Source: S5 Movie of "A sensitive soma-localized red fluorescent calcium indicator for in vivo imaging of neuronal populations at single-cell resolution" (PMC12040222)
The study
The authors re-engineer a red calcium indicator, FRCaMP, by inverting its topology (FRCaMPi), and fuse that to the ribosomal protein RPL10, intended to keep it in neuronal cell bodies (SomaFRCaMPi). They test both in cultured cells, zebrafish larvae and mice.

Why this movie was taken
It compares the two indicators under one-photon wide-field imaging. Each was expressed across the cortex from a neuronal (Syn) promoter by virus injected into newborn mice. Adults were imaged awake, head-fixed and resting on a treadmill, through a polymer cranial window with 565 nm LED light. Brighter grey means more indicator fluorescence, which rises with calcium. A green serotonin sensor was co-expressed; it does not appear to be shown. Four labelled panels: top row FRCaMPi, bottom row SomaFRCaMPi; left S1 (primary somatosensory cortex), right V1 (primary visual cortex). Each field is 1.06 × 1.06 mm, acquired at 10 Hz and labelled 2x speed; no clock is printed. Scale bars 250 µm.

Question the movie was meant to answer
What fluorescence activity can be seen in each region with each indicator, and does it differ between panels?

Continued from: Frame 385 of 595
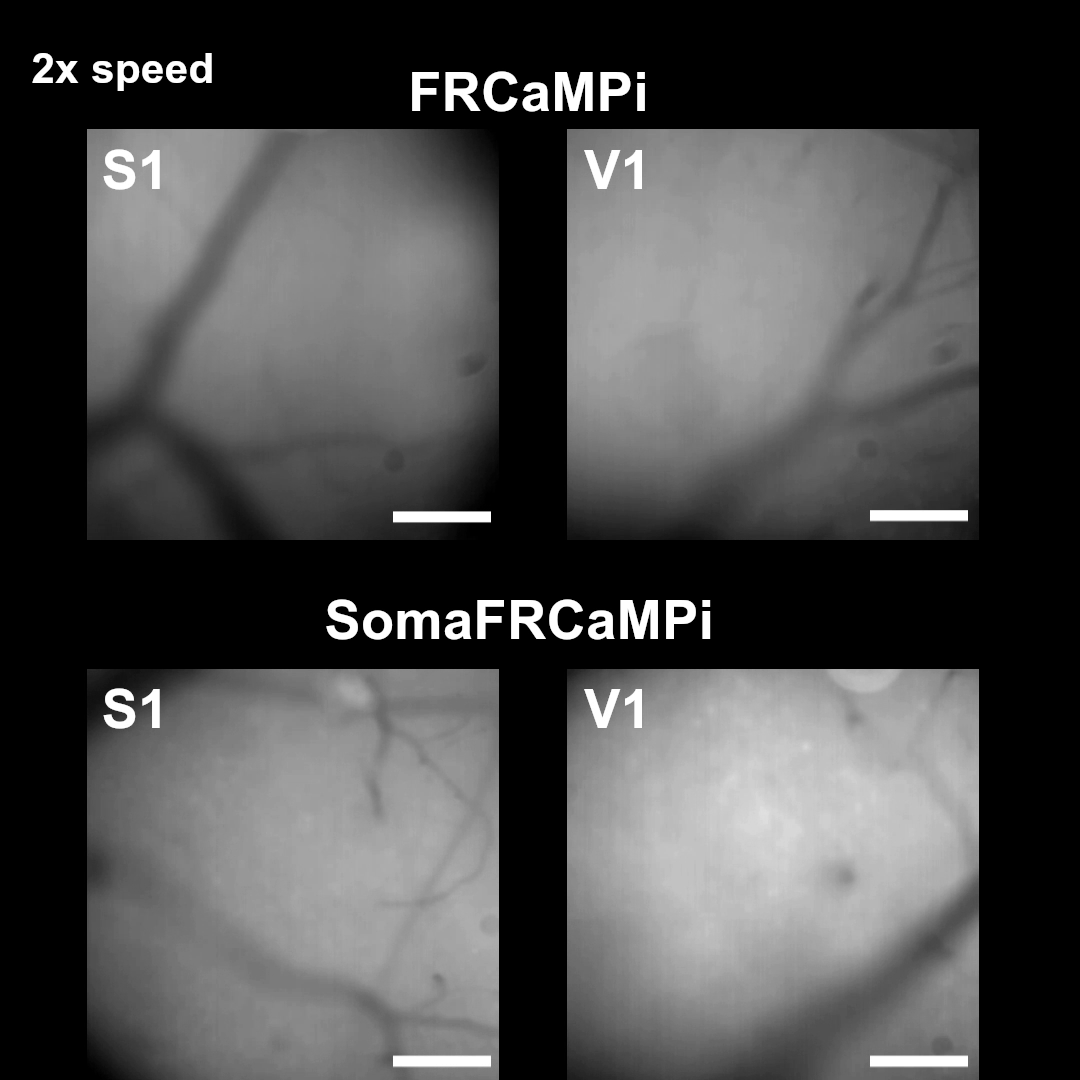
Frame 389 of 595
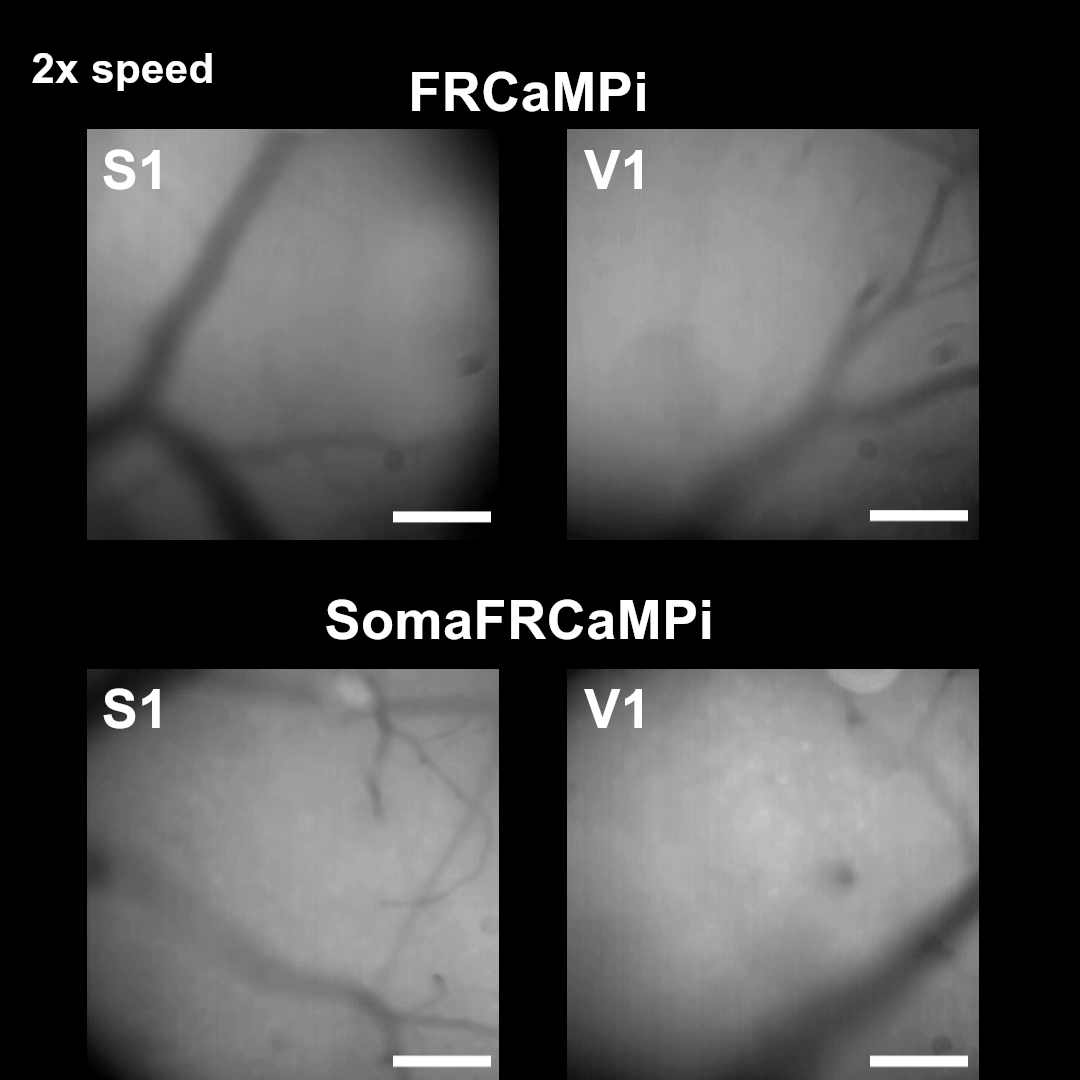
Neurons in the SomaFRCaMPi V1 field begin to leave the staged bout. The pooled glow, which took more than a second to grow, falls by about a tenth over two successive exposures (0.2 s). Gradual recruitment followed by a quick decline suggests that many cells reduce their spiking nearly together, letting pumps and buffers overtake calcium entry. The large vessel darkens too, because some of the lost light was scattered or out of focus over it.

Somata lag behind the glow, and nearly as many are resolvable as before. The cell well above the dark spot weakens but persists, and several just above the spot stand out more clearly once the background falls, as do a few in the middle. Their better contrast mostly reflects unmasking and need not mean new firing, though slower clearance or continued spiking could keep them bright.

SomaFRCaMPi S1 hardly changes. FRCaMPi S1 brightens by about 4% and V1 stays nearly steady, without resolved somata.

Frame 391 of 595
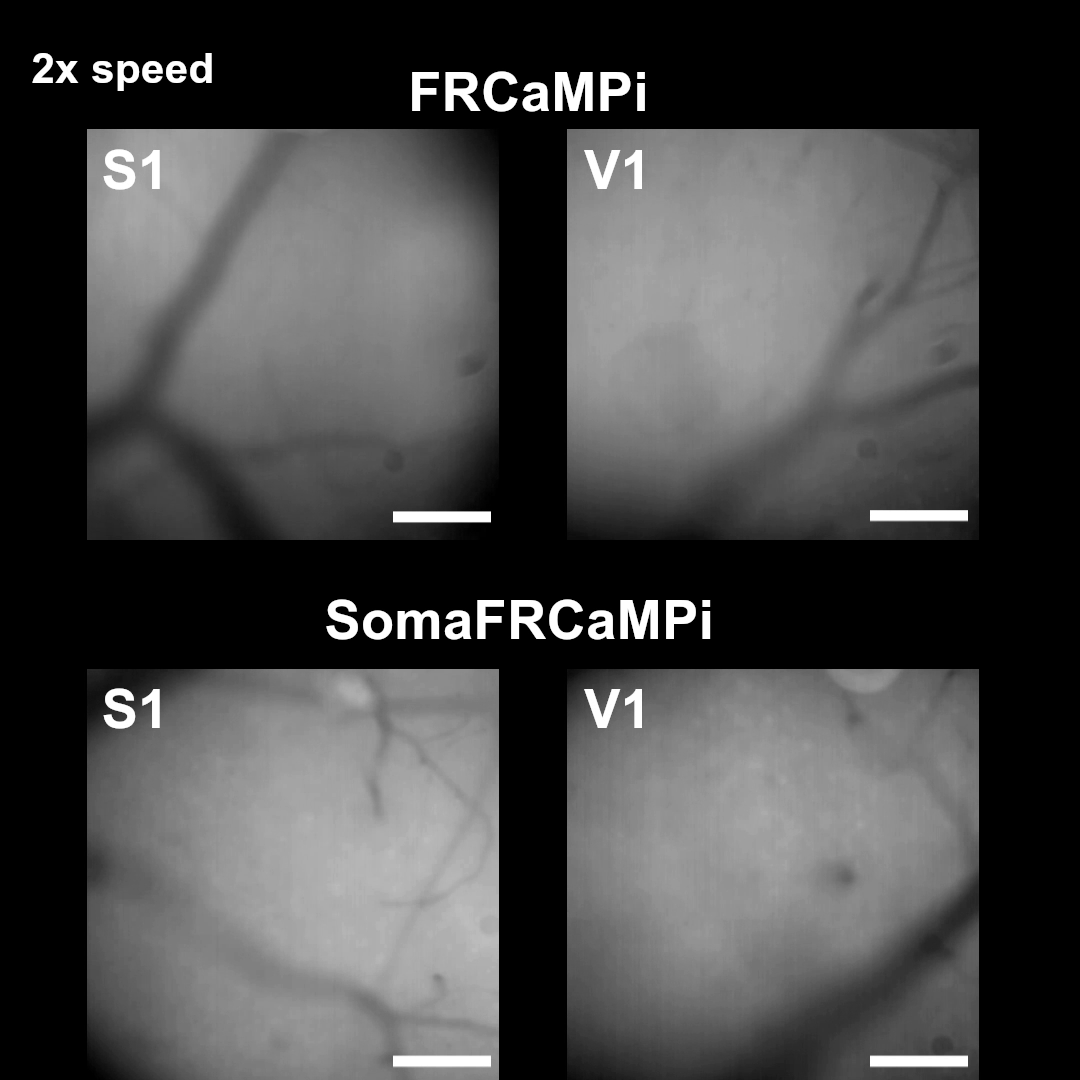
Neurons in the SomaFRCaMPi V1 field continue to leave the staged bout. The pooled calcium signal falls again over 0.2 s, a little faster than before, so the decline is continuous and accelerates. Firing probably dropped further across the population, letting pumps and buffers overtake calcium entry. The large vessel darkens too, so lost scattered light is part of the fall.

Somata now follow the glow down, and the number that stand out roughly halves. The cell well above the dark spot is weaker and the central cluster almost merges into its surroundings, which uniform dimming alone would not explain. A soma just above the spot stays distinct, perhaps through later firing or slower clearance.

SomaFRCaMPi S1 brightens diffusely by about 6%, with at most one newly distinct cell. Both FRCaMPi fields dim by 1-2%, without resolved somata.

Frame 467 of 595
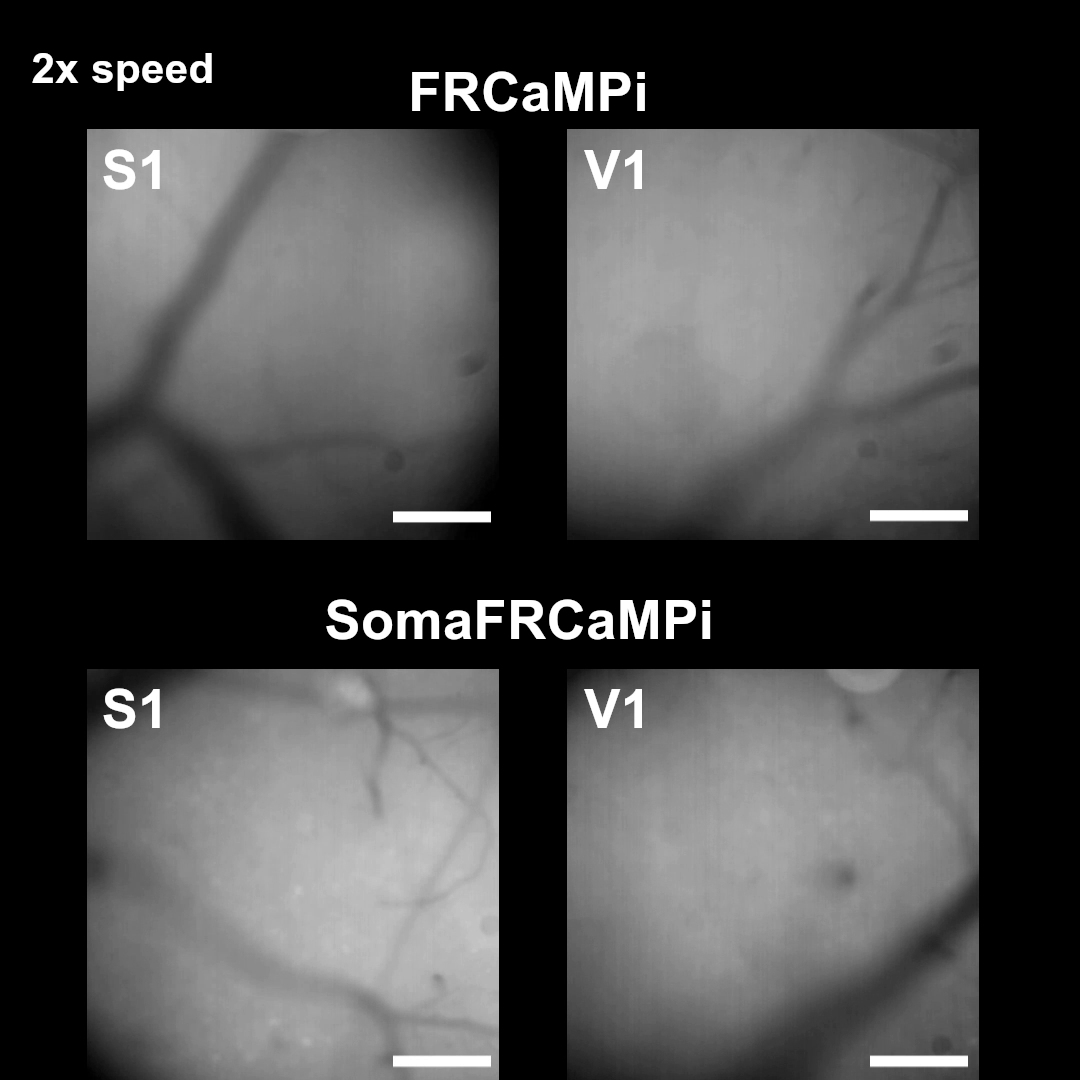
Neurons in the SomaFRCaMPi V1 field go through about 5 s of changing local activity (taking distinct exposures as 0.1 s apart). The bout first rebounds for about 0.4 s: the glow rises again and several somata above and around the dark spot reappear, then fade within the first second. A quiet stretch follows, with a few points above the spot showing weakly in turn. In the last 1.5 s the glow swells twice, reaching about the level of the previous bout, and a row of somata above the spot stands out before fading into the tissue. Only some of the visible cells take part, so the glow probably includes out-of-focus neurons firing with them.

SomaFRCaMPi S1 becomes active at the single-cell level: about ten distinct cells emerge roughly 3 s in, on both sides of the large vessel, then fade; a smaller, partly different set has appeared again by now. Local spiking probably comes and goes in scattered cells, since uniform brightening would not pick them out. Both FRCaMPi fields vary diffusely by around 10%, without resolved somata.

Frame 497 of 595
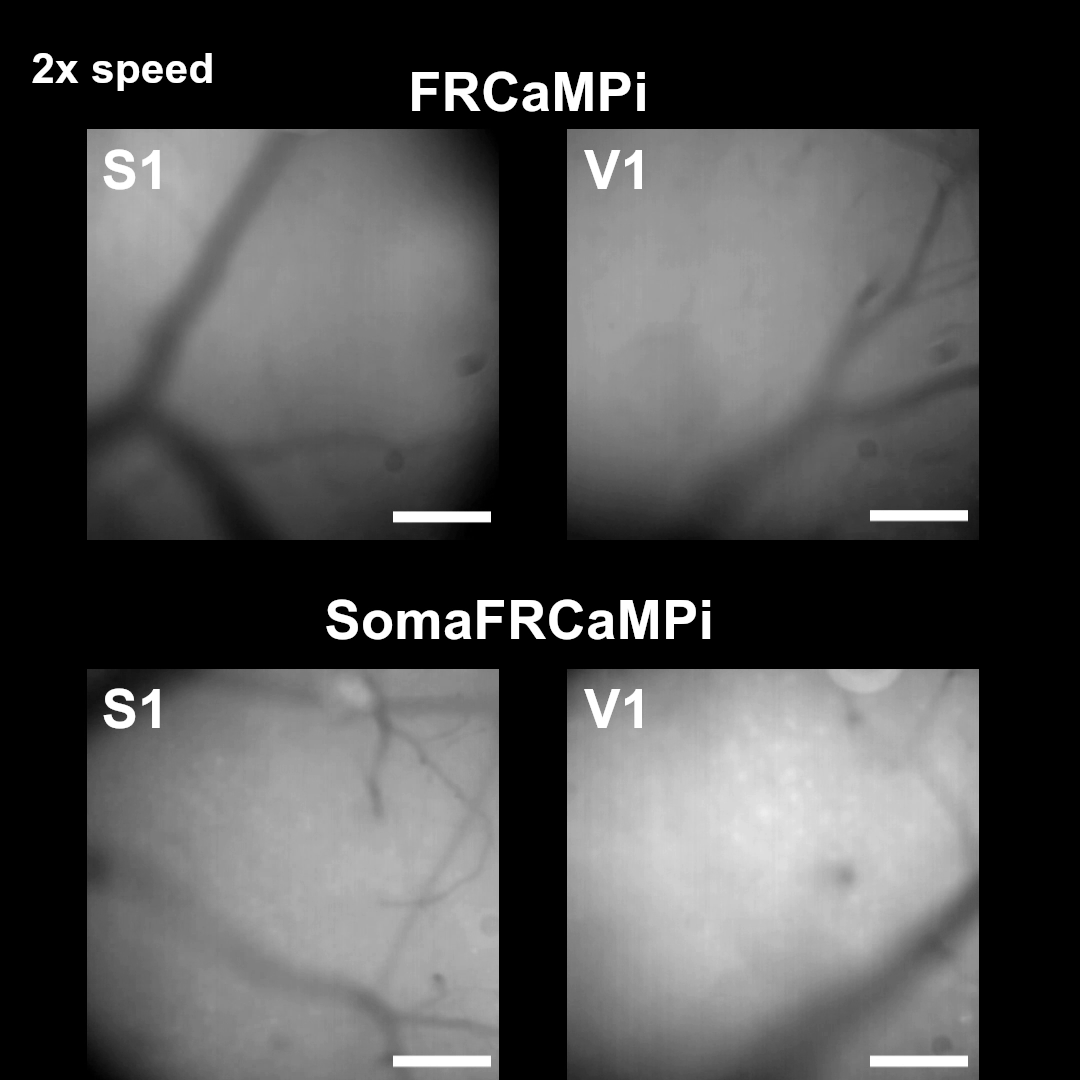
Neurons in the SomaFRCaMPi V1 field go from brief local firing to another shared bout within 2 s (taking distinct exposures as 0.1 s apart). A few somata above the dark spot stand out as the pooled signal dips to its lowest at about 0.5 s, and more show weakly there as it recovers. These fade, and over the last half second the glow climbs steeply. Rising shared input or recurrent excitation probably recruits many neurons, so calcium entry outpaces clearance. The early cells fade just before the surge, so they need not have triggered it.

The rise is first broad, then a dense group of somata well above the spot stands out, a region active in earlier bouts. These cells stay resolvable despite the strong glow, probably because their own calcium rises are large.

SomaFRCaMPi S1 stays active for the first 1.5 s: a soma toward the top of the field brightens transiently, and the number of distinct cells peaks at about a dozen just as the V1 surge is about to begin. Most then fade and the tissue dims, so its local activity has probably subsided. FRCaMPi V1 swings diffusely by about 10% and S1 slightly less, without resolved somata.

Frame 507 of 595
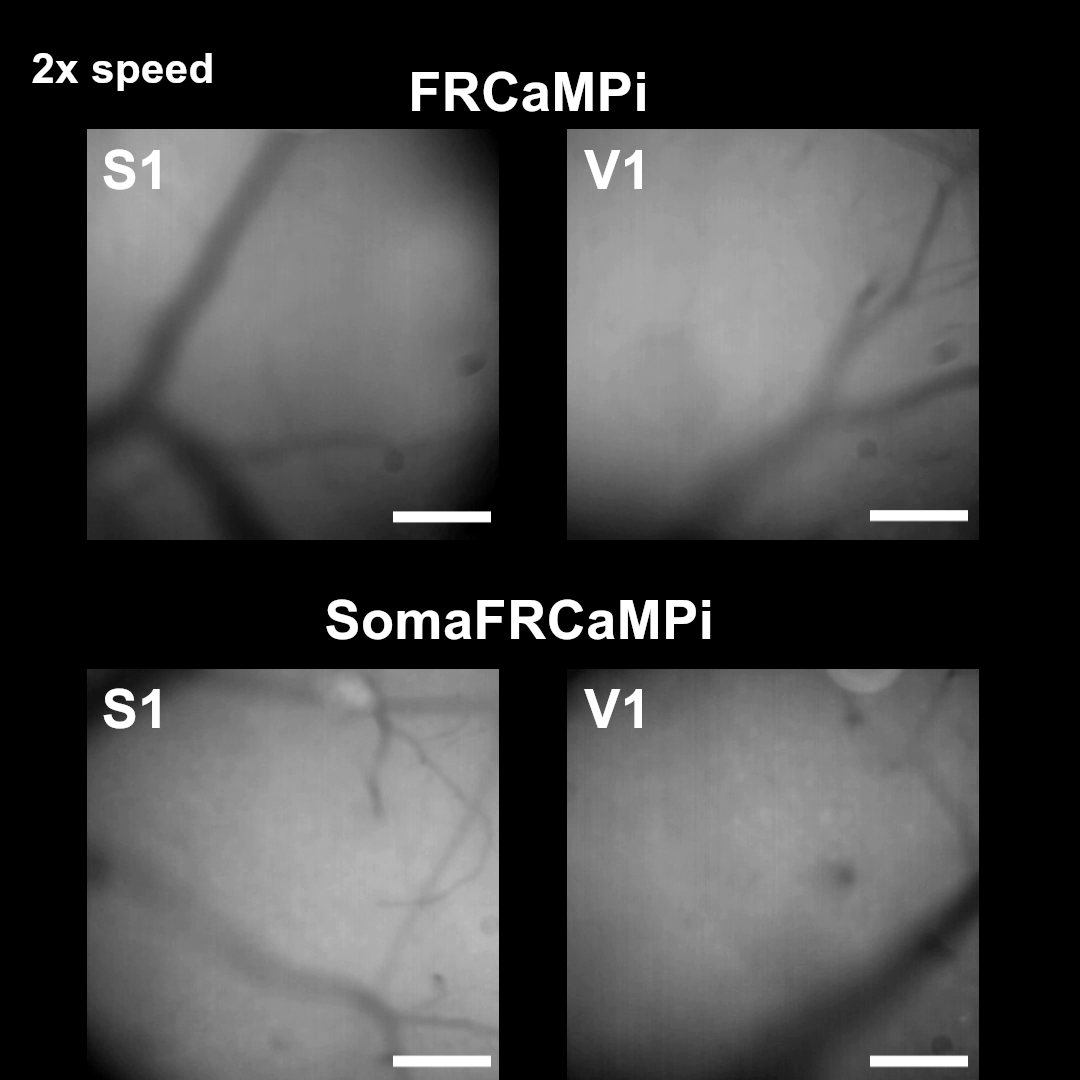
Neurons in the SomaFRCaMPi V1 field leave the shared bout over about 0.7 s (taking distinct exposures as 0.1 s apart), in a fairly continuous decline without a single abrupt step. Cells probably stopped spiking at somewhat different times, so pumps and buffers gradually overtook calcium entry. Increased blood absorption could add to the fall.

The glow around the dense group well above the dark spot fades first. Several of its somata then stand out more sharply at about 0.2-0.3 s, mostly because less out-of-focus signal masks them. Most fade next, but a couple in that group and another farther toward the field edge stay distinct to about 0.5 s, then nearly merge into the tissue. Later firing or slower clearance could explain this lag; uniform dimming alone could not.

SomaFRCaMPi S1 fluctuates and ends about where it began, without newly distinct cells. FRCaMPi V1 brightens diffusely by several per cent and S1 changes little, without resolved somata.

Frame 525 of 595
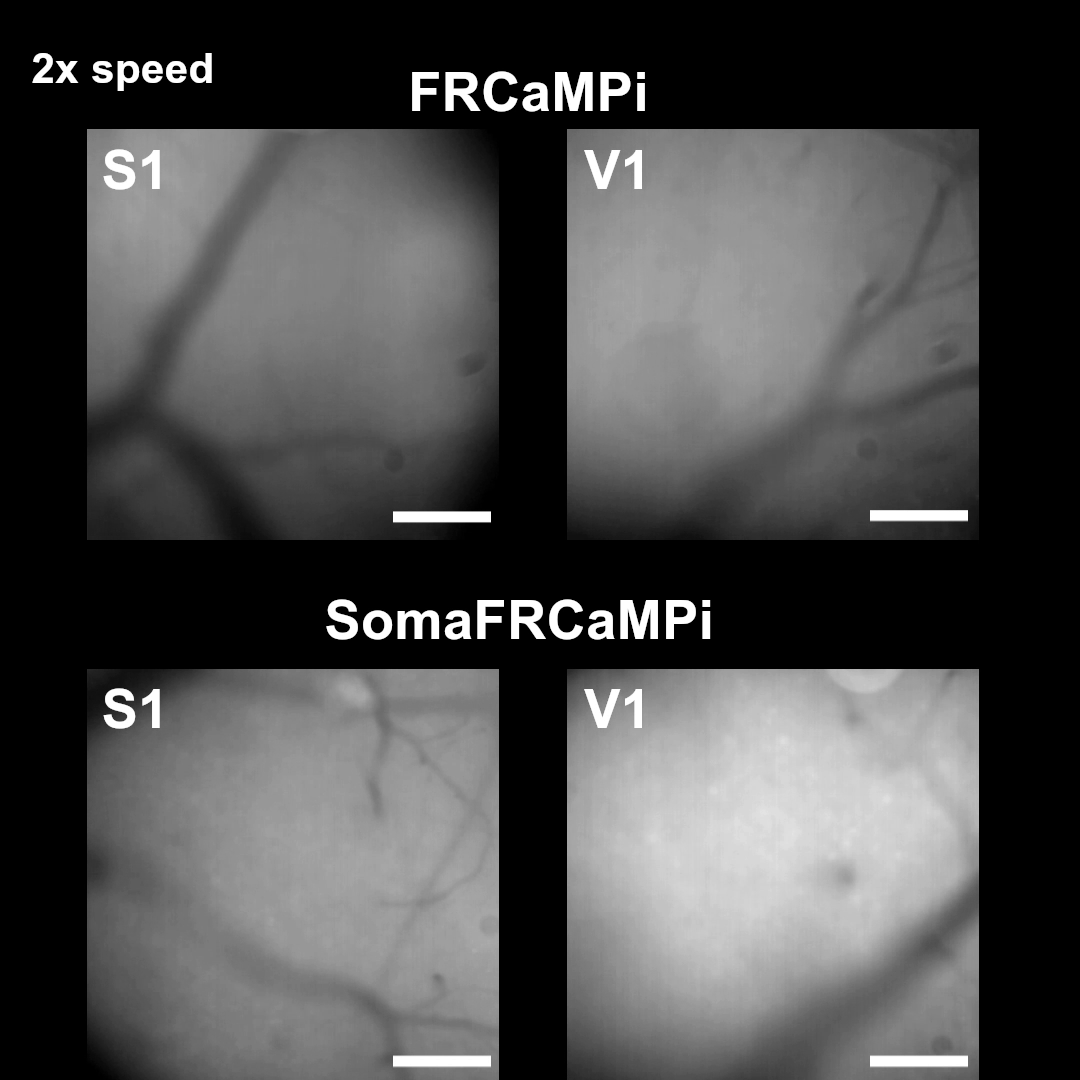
Neurons in the SomaFRCaMPi V1 field fire in two shared bursts in quick succession. After about 0.4 s of near quiet (taking distinct exposures as 0.1 s apart), the pooled glow rises within roughly 0.3 s and collapses over the next 0.3 s. It then surges higher in about 0.2 s. Rapidly renewed network input probably drives calcium entry again before all cells have cleared the first load.

One soma in the upper field, far from the large vessel, supports this: it appears with the first burst, stays visible through the dip and remains bright in the second. Scattered somata above the dark spot stand out as the first glow eases, and a cluster just above the spot becomes distinct in the second surge. The vessel lightens with the glow, through scattered light. A brighter lamp is unlikely, because the outline of the pale disc at the field edge gains no contrast, and it would not select those cells.

SomaFRCaMPi S1 dims diffusely by about 6%, through lower pooled calcium or more blood absorption. Both FRCaMPi fields also dim, by 6-8%, without resolved somata.

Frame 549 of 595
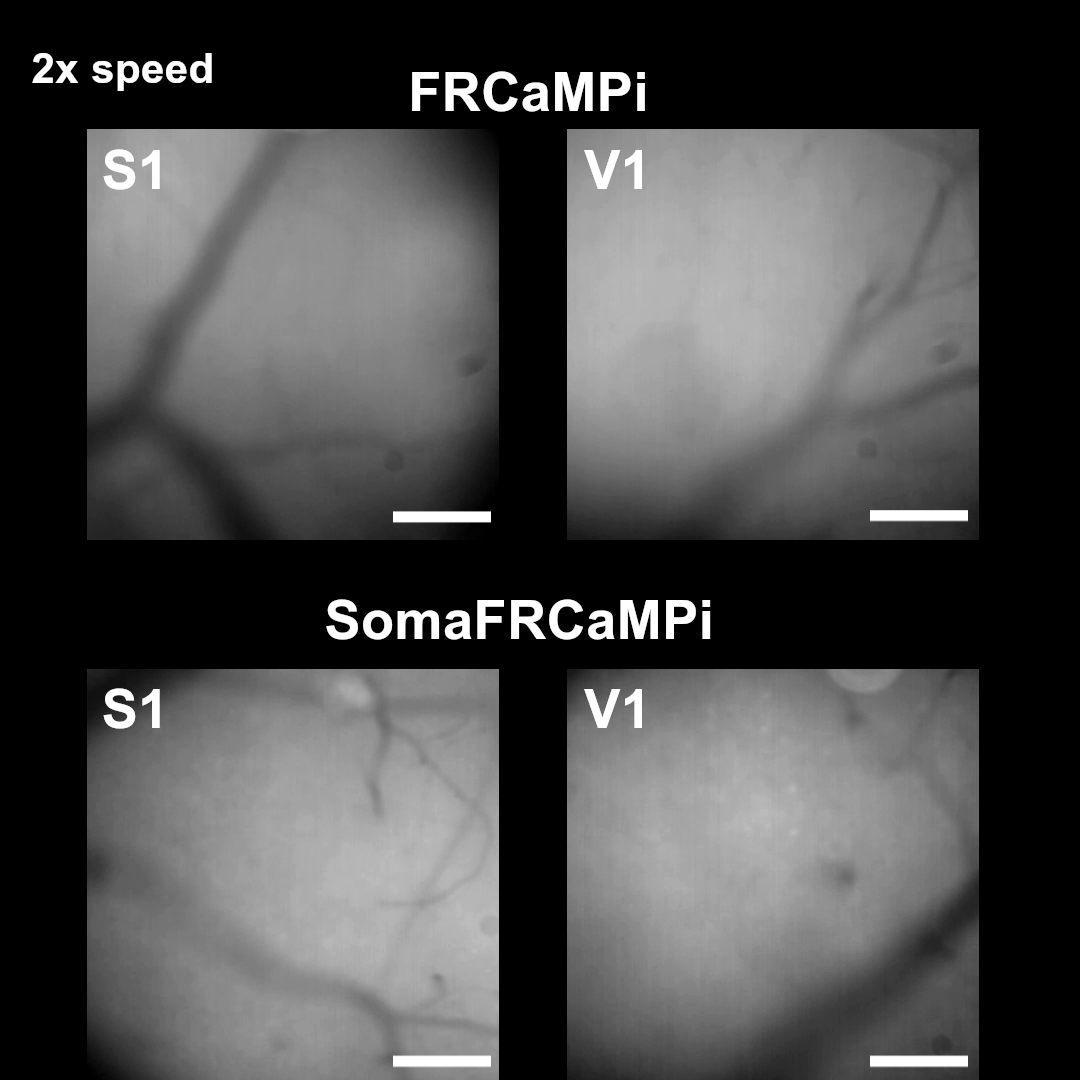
Neurons in the SomaFRCaMPi V1 field extend the two quick bursts into a series of three. The second burst climbs for another 0.2 s with the cluster just above the dark spot standing out, then its pooled glow collapses by 0.5 s (taking distinct exposures as 0.1 s apart). A third surge is under way by 0.8 s and peaks at about 1.0 s. Burst peaks about 0.7-0.8 s apart suggest alternation between network drive and recovery, though three are too few to establish a rhythm.

The third burst is concentrated in the middle and upper field, whereas the second spread broadly toward the large vessel. The network thus probably recruits overlapping but different populations; uniform lamp variation would not shift the pattern. As the glow falls again, the somata keep their brightness about 0.1-0.2 s longer, so several above the dark spot become clearer before fading to faint points.

SomaFRCaMPi S1 brightens diffusely without a clear set of newly active cells. FRCaMPi S1 brightens by about 10%, and FRCaMPi V1 by about 15%, rising steeply only at the end. Pooled neuropil activity or reduced blood absorption could explain either; neither resolves a soma.

